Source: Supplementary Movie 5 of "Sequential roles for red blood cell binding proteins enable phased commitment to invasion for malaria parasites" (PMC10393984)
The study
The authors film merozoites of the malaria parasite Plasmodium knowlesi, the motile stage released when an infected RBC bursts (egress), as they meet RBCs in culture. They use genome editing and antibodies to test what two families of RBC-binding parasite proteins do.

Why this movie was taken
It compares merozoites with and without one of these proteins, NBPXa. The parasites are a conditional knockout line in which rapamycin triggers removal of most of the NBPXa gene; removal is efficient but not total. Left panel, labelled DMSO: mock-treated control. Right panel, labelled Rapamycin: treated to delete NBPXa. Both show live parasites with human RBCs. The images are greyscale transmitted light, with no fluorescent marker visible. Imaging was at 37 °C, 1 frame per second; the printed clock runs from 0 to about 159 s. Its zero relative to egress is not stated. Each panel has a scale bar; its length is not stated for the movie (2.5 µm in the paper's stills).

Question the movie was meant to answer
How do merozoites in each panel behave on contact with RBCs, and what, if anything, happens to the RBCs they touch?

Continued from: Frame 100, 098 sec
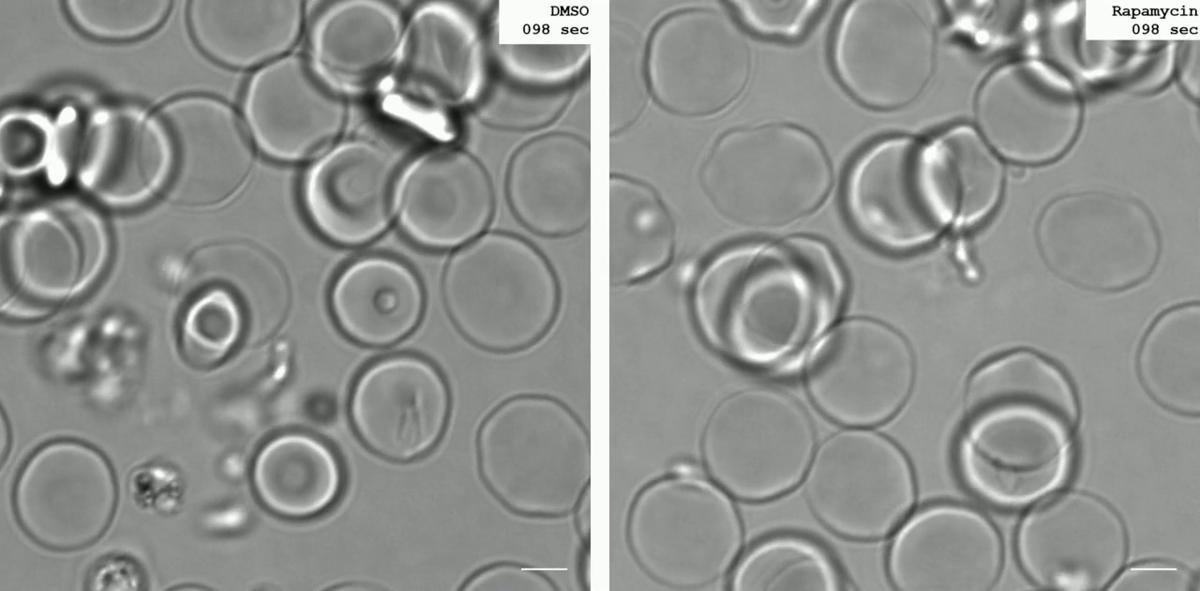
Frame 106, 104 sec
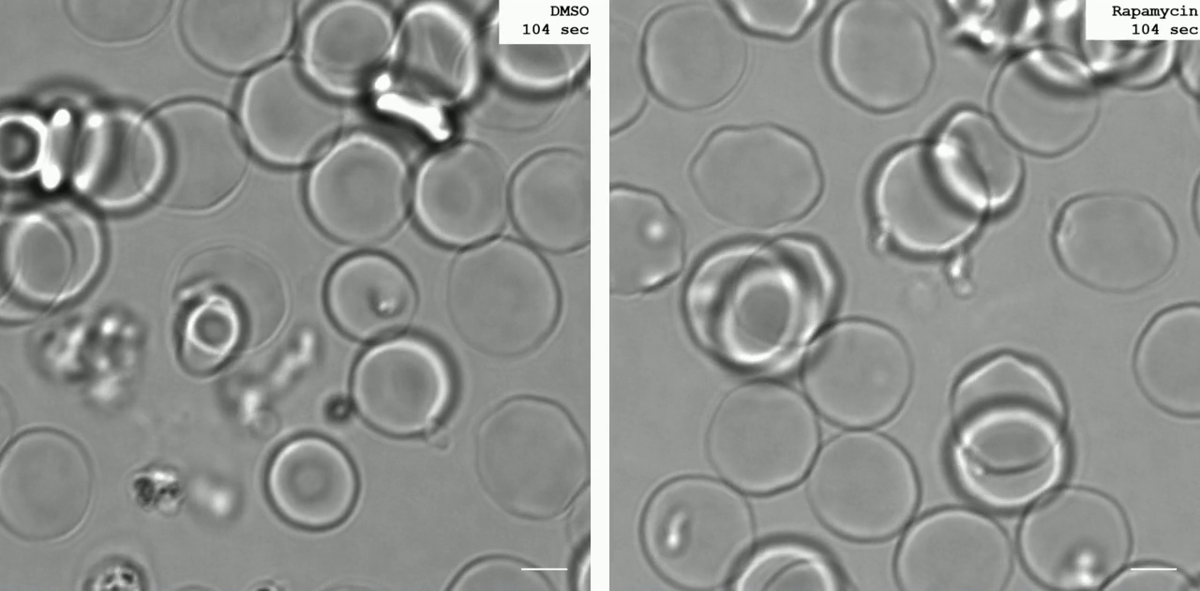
Control merozoites again cross a host after loading it. The parasite that creased the lower red cell slides across the disc to the far rim and projects beyond it by 104 s, leaving a smooth, rounder cell with a thick rim; it is still attached there. The upper red cell has also flattened, but its rim stays slightly peaked where its merozoite was last seen, so that parasite may still be held at the edge. The entry candidate in the middle cell shifts off-centre and becomes a bright comma shape at 102–104 s, with a dark dimple beside it. A surface merozoite tipping over could look like this, but the parasite has stayed in this host since it rounded up, and in another film of this study the membrane dimples in the same way beside a parasite that has just entered. Internalisation remains the better reading.

In the rapamycin panel, one merozoite leaves the rim of its host in the distorted pair, looks compact just outside at 102 s, then lies slender along it without folding the cell. The formerly end-on parasite glides onto its host's disc, which stays smooth. A faint slender body crosses open space to the oval cell, whose edge is slightly notched by 104 s. Motility and attachment persist, with only weak host response here.

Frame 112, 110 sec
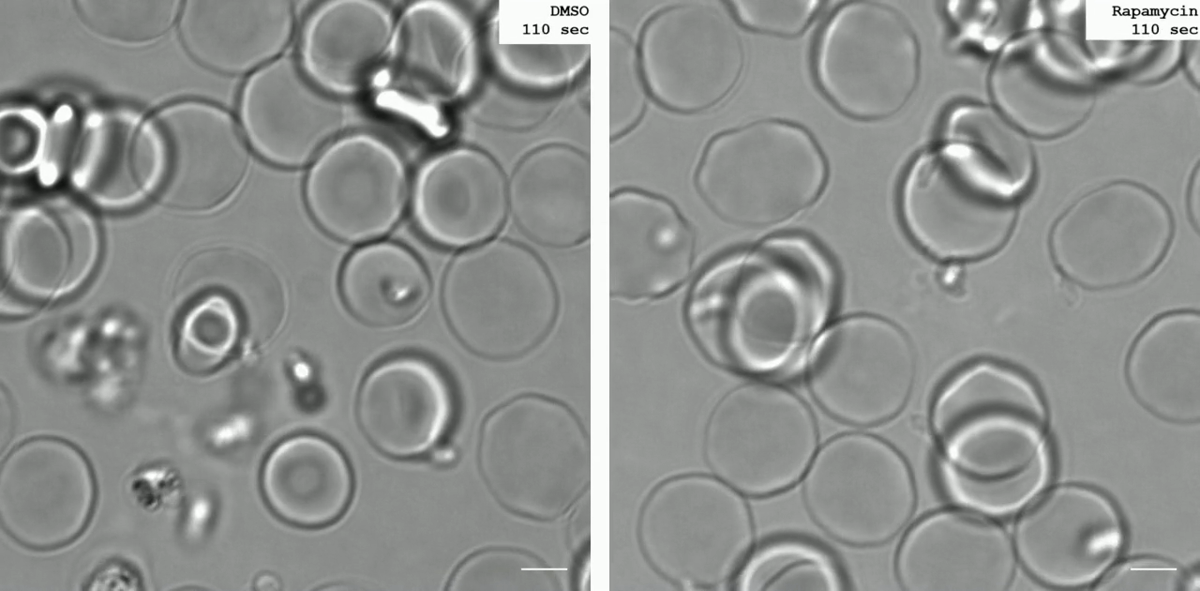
Merozoites in both panels keep gliding, but a control parasite may now be settling onto a host rim. After crossing the lower red cell, it stays at the far edge and changes from a faint projection into a compact bright knob by 107–110 s. The adjacent rim flattens and thickens, suggesting sustained adhesion and perhaps end-on attachment; tilting could contribute, and this parasite is still outside. The upper red cell also keeps a small bump on its upper rim, where its merozoite was last seen. In the middle cell, the comma-shaped body rocks beside a darkening local groove while the disc stays round. Host membrane folding in around a recently entered parasite would look like this, and the body does not glide away; a surface parasite denting the membrane is not strictly excluded.

Rapamycin-treated parasites traverse and leave: one slides off the lower-left cell, and another rounds the oval cell's edge, whose notch smooths out. The lower-right host gains a thicker rim and shading as a bright merozoite reaches its side, suggesting weak loading. In the distorted pair, one merozoite moves from the rim onto the disc as the partner cell creases strongly again. Since the two cells overlap and shift together, parasite traction cannot be separated from tilting or mutual contact.

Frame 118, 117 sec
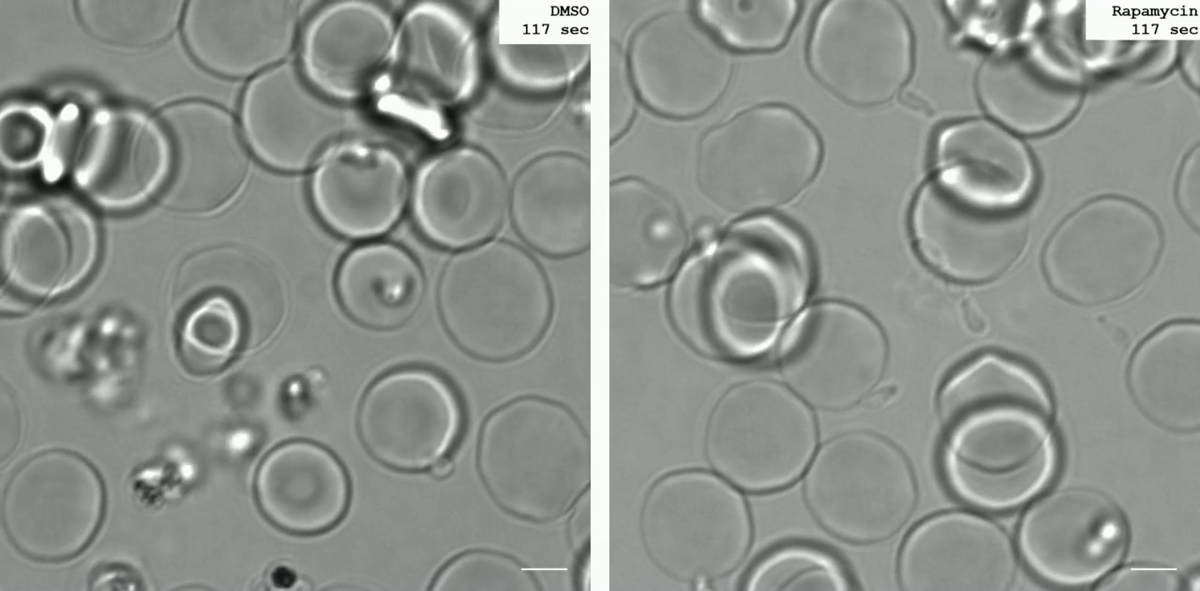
In the control, a merozoite is probably entering the upper red cell. The small bump that stayed on its upper rim gives way at 113 s to a bright spot within a faint round outline just inside the rim, and by 115–117 s the membrane there folds into a sharp notch as the rim thickens. The host disc stays round and unfolded while the parasite passes the rim, unlike the whole-cell wrapping seen earlier, so gripping and entry look like separate steps. The junction itself is not resolved, so a parasite pressing a pit into the surface remains possible. The knob-like merozoite stays on the lower red cell's rim while that host grows more even, so attachment outlasts the strong loading. The comma-shaped body still rocks in the middle cell without leaving it.

Treated merozoites are dispersing. Slender bodies leave the distorted pair's lower edge, the pair's top and the oval cell, while another slips from the peaked stack onto a neighbour's rim. Their hosts stay largely smooth, apart from brief rim flattening as one parasite slides along the pair's left cell. The stack remains peaked after its merozoite leaves, favouring tilt or stacking over traction by that parasite. The pair's creased partner also reopens. Motility thus outlasts repeated contacts without visible commitment.

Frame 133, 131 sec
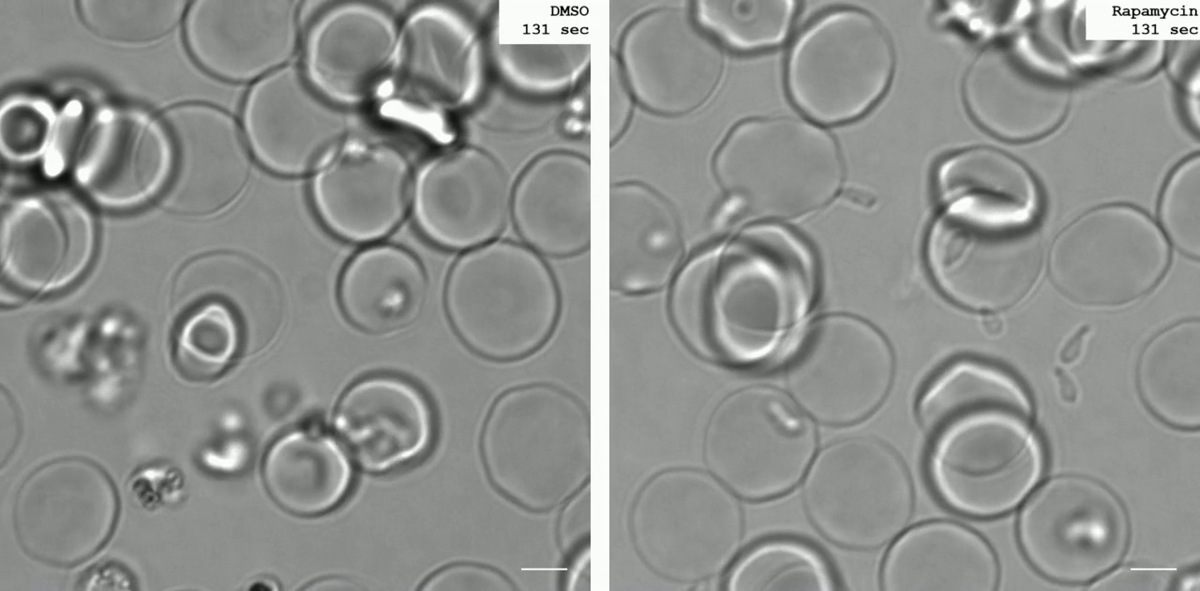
A control merozoite now appears to enter the lower red cell, in the clearest such sequence so far. The knob that had stayed on its rim shrinks outside while a small body grows just inside, with the parasite straddling the membrane at about 121–123 s; by 125–126 s only a small round outline remains, inside the rim. The disc stays smooth throughout, as expected if strong folding precedes entry rather than accompanies it. Almost at once other merozoites arrive: a trail of joined bodies with haemozoin behind it touches the opposite edge at 125 s, an elongated parasite lies across the disc at 127 s, and by 131 s creases are deep and the outline angular, probably because these newcomers couple their motors to the membrane. A second, unattached dark body drifts nearby. The upper cell keeps its notch, and the comma-shaped body in the middle cell becomes a compact spot; neither host has spiked.

Treated merozoites traverse hosts gently. One slides along a rim, transfers to the next red cell, stands as a bright spot at 129 s and lies down by 131 s, leaving both discs smooth. Another crosses the distorted pair's lower cell without folding it, while a third stays tethered at its edge. A slender parasite passes the peaked stack without changing its shape, further favouring tilt or stacking there.

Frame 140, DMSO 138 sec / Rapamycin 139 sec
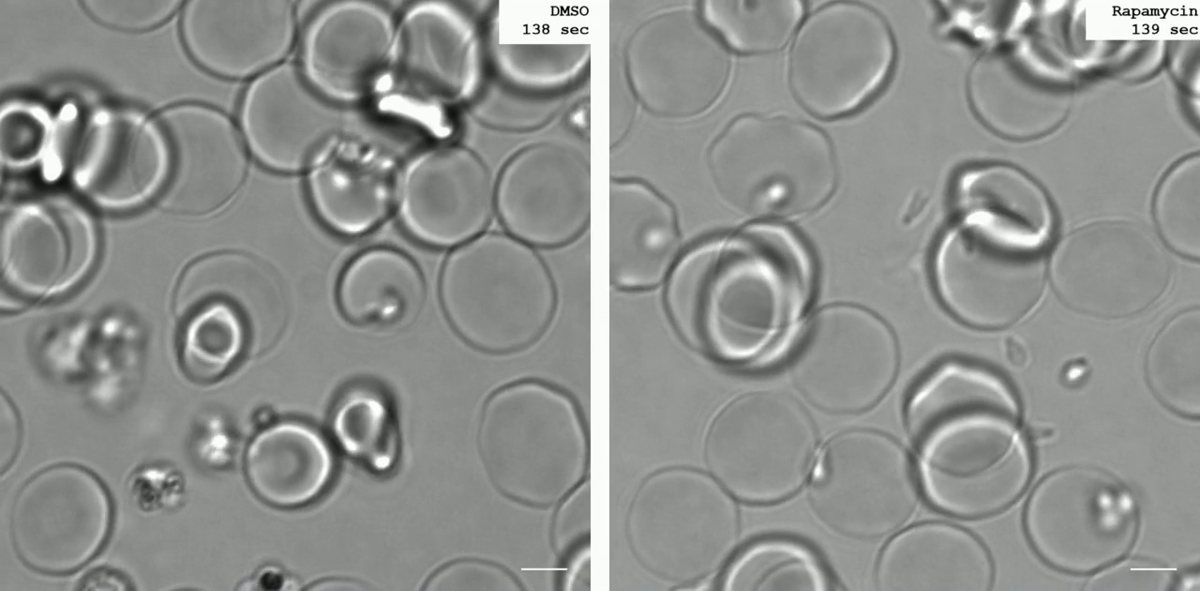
A control host has collapsed from a folded disc into a compact, angular body, among the strongest deformations so far. The lower red cell narrows steadily from 132 to 138 s, ending with a bright spot at one tip, close to where the earlier parasite passed the rim. Two causes could add together: continued wrapping by the newly arrived merozoites, and membrane change following the probable entry. The haemozoin that came with the newcomers is lost between the two cells at about 133 s, while the dark body seen on the neighbouring cell is the separate, drifting one. The middle host's rim folds inward beside the comma-shaped parasite, as expected if the membrane is reshaping around a recent entry. The upper host, notched since about 115 s, develops several bright spots and a beaded upper rim from about 136 s. This is probably early echinocytosis, some 23 s after its merozoite passed inside the rim, although more merozoites arriving could contribute.

Treated merozoites still glide without folding hosts. One climbs onto the angular cell, another slides between two smooth discs, and the tethered one comes free by 139 s, so its attachment was not commitment.

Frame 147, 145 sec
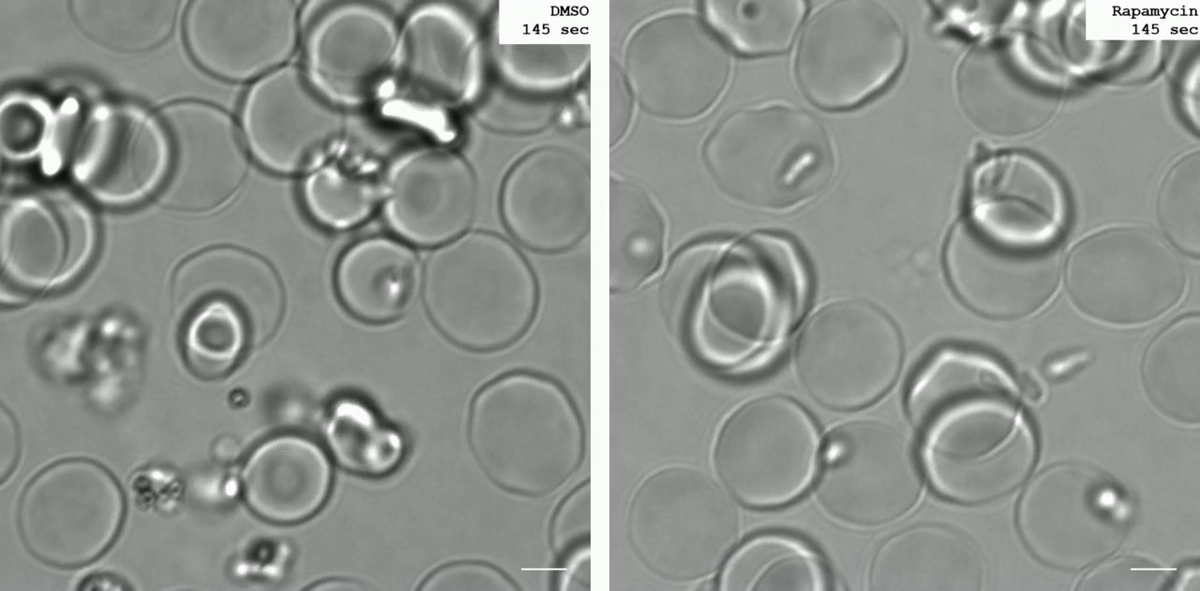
A control red cell has stayed collapsed for more than ten seconds, outlasting the earlier folds. Folded since about 129 s, the lower host remains compact to 145 s while it turns and its bright lobes rearrange. Continued grip by the merozoites that reached it is one explanation, and shape change after the probable entry at its rim is another. A bright body with an out-of-focus dark mass, probably a merozoite still joined to the haemozoin, comes into view attached to the collapsed cell by 145 s, which supports continued grip. The separate dark body drifts off alone into open space and has no bearing on the collapse. The upper host has become smaller in outline and its beaded rim sharpens, which fits early echinocytosis better than before, though clustered merozoites are not excluded. The middle host rounds up around its still-turning parasite, without spiking.

Treated merozoites keep gliding: one tips end-on at the angular cell's edge, then lies across its disc, and another reaches the creased upper cell of an overlapping pair as that cell opens. A third pivots between two discs, one gaining a thicker rim, probably through mild loading or tilting. No treated host collapses.

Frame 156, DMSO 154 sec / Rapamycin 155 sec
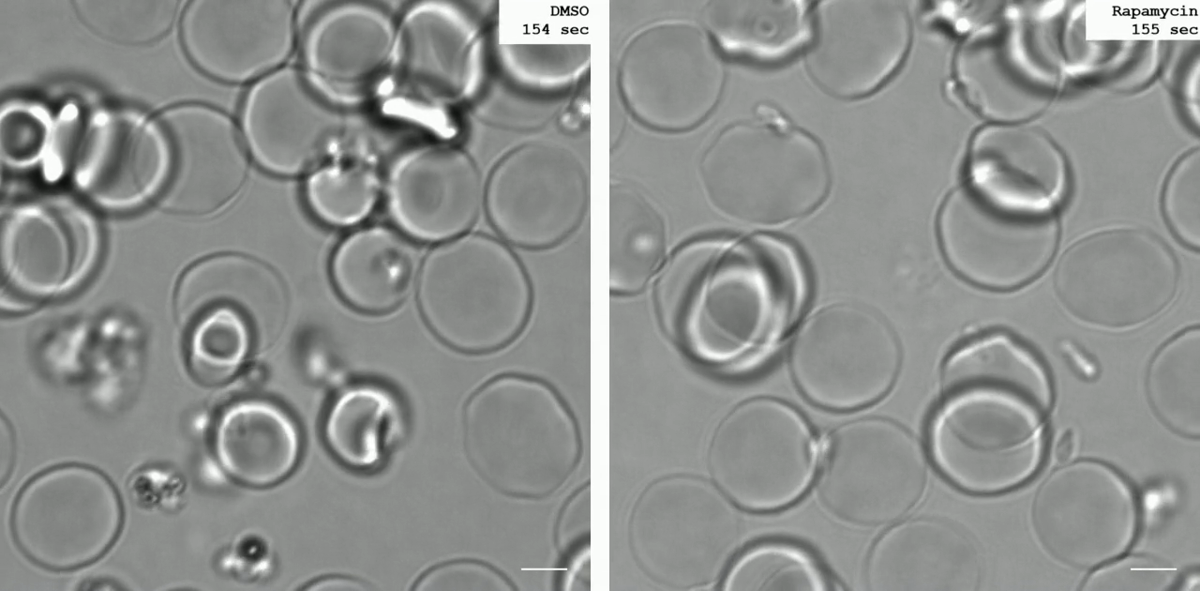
The collapsed control host reopens while parasites remain attached. By 147 s the compact cell has sprung into a rounder one, so the spectrin skeleton still recoils, yet a sharp crease remains and becomes a notch on one side by 153–154 s. The notch lies near a small body at that edge and resembles the local inward fold left after entry in another film of this study, but continued surface grip could also hold it. A bright body trailing the blurred haemozoin stays joined to the opposite edge and swings as the cell moves, so it is tethered rather than gliding. In the neighbouring host, the rim thickens and cups at 151 s as small bodies work along its edge, then evens out, leaving a faint outline over the disc. The middle host stays round around its bright spot, and the upper one keeps its beaded rim without further spiking.

Treated merozoites leave their hosts: one slides off the angular cell, others quit the lower-right disc, and slender bodies pass from the overlapping pair to the red cell above. Discs mostly stay smooth. The pair's upper cell creases more as those bodies depart, suggesting tilting or another, unresolved parasite.

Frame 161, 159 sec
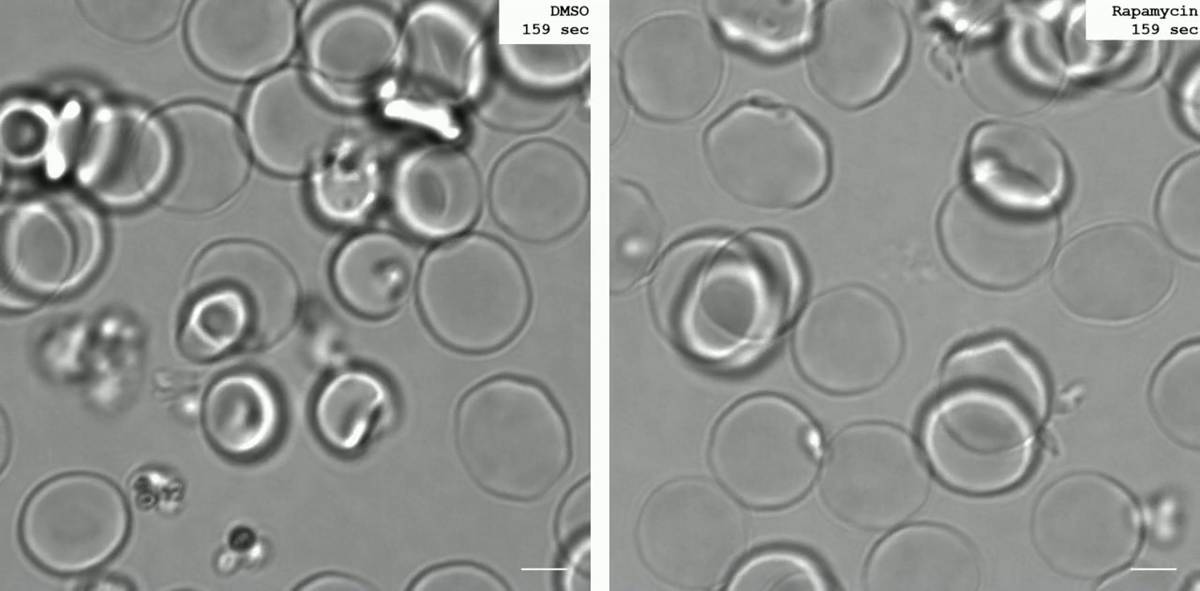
The upper control host now looks convincingly echinocytic: by 156–159 s, small spots cover its disc as well as its rim, the outline is scalloped, and it is about 30% narrower than at the start. In *P. knowlesi* such spiking often follows invasion, and here it follows the probable entry at this cell's upper rim about 45 s earlier, although parasite secretion without entry could also trigger it. The thick-rimmed red cell beside the notched one cups again, thickening on one side from 157 s and dimpling deeply at 158 s, while small bodies remain at its opposite edge. This probably reflects renewed parasite traction, partly eased by 159 s. The notched cell stays sharply creased, with a bright body still tethered to it, and the middle host stays round with its parasite in place.

Treated merozoites still attach without folding hosts: one stands up on the angular cell's rim at 155 s and lies flat by 158 s, with only a slight dent, while another touches the peaked stack's edge. By the end, treated parasites keep motility and contact but mostly lack strong host deformation, supporting a role for NBPXa in that coupling.

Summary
Merozoites use an actin-myosin motor to glide over red cells. When adhesion couples that motor firmly to the host, the pliable, spectrin-backed membrane bends. Both populations dispersed within about 15 s and then moved from host to host; tracked treated parasites averaged about 1 µm/s, taking a red cell as 7.5 µm across, close to the 1.1 µm/s reported for *P. knowlesi* [PMC13212327].

Control merozoites repeatedly folded their hosts: the middle cell at 13–14 s, the flat lower cell at 30–33 s, the middle cell at 37–41 s and again at 67–80 s, the upper cell around 92–94 s and the lower cell at 129–138 s. Most folds relaxed within seconds, consistent with elastic recoil after release. Three control hosts then show probable entry. In the middle cell a slender parasite became a small round body at about 82 s and never left. In the upper cell a bump on the rim gave way to a spot inside it at 113 s. In the lower cell a knob on the rim straddled the membrane at 121–123 s and was a round outline inside by 125–126 s. By the end the upper cell was crenated, the lower cell notched and the middle cell grooved beside its parasite.

Treated merozoites glided, attached and briefly stood on end, but mostly left discs smooth. One treated pair was an exception, distorting from 66–82 s, when several joined merozoites moved onto it, and creasing intermittently afterwards. No entry or crenation was seen there.

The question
The movie answers most of the question. Merozoites in both panels contact and traverse red cells, but strong folding is frequent only in the control (14, 33, 67, 94 and 131 s), and only control parasites go on to probable entry (82, 113 and 125 s) and host echinocytosis (from about 136 s). Most treated hosts stay smooth beneath parasites (131 and 159 s), so NBPXa probably helps couple motility to host deformation rather than powering gliding or initial attachment, and without that step parasites do not progress. The distorted treated pair (82–95 s) prevents an absolute claim: many parasites at once, overlap, tilting, residual coupling or an unexcised parasite could explain it. The movie shows one field per condition and no vacuole marker, so it cannot establish how often either population invades.

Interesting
First, treated merozoites stand on end, then lie down and leave (44–49 and 129–131 s), whereas a control merozoite that stopped on a rim at 104–110 s went in at about 121–125 s. End-on contact may therefore be separable from commitment. I am moderately confident, because apical polarity is unresolved. Labelled apical organelles and a calcium reporter could test whether the apex contacts the host and secretes.

Second, in the control, deformation and entry look like separate steps. The upper and lower cells were wrapped or creased by a merozoite, recovered, and stayed smooth while a parasite passed the rim; shape change came afterwards, and the upper cell began to crenate about 23 s later and ended about 30% narrower. I am fairly confident of the order, less so that the same merozoite made each step. Membrane and parasite labels in three dimensions, plus host calcium dye, could test this.

Third, haemozoin crosses several treated hosts with slender bodies beside it, then reaches open space by 95 s. Merozoites probably tow it, perhaps through residual membrane; I am moderately sure. Membrane labelling would reveal a tether, and an actin inhibitor should stop towing but not drift.

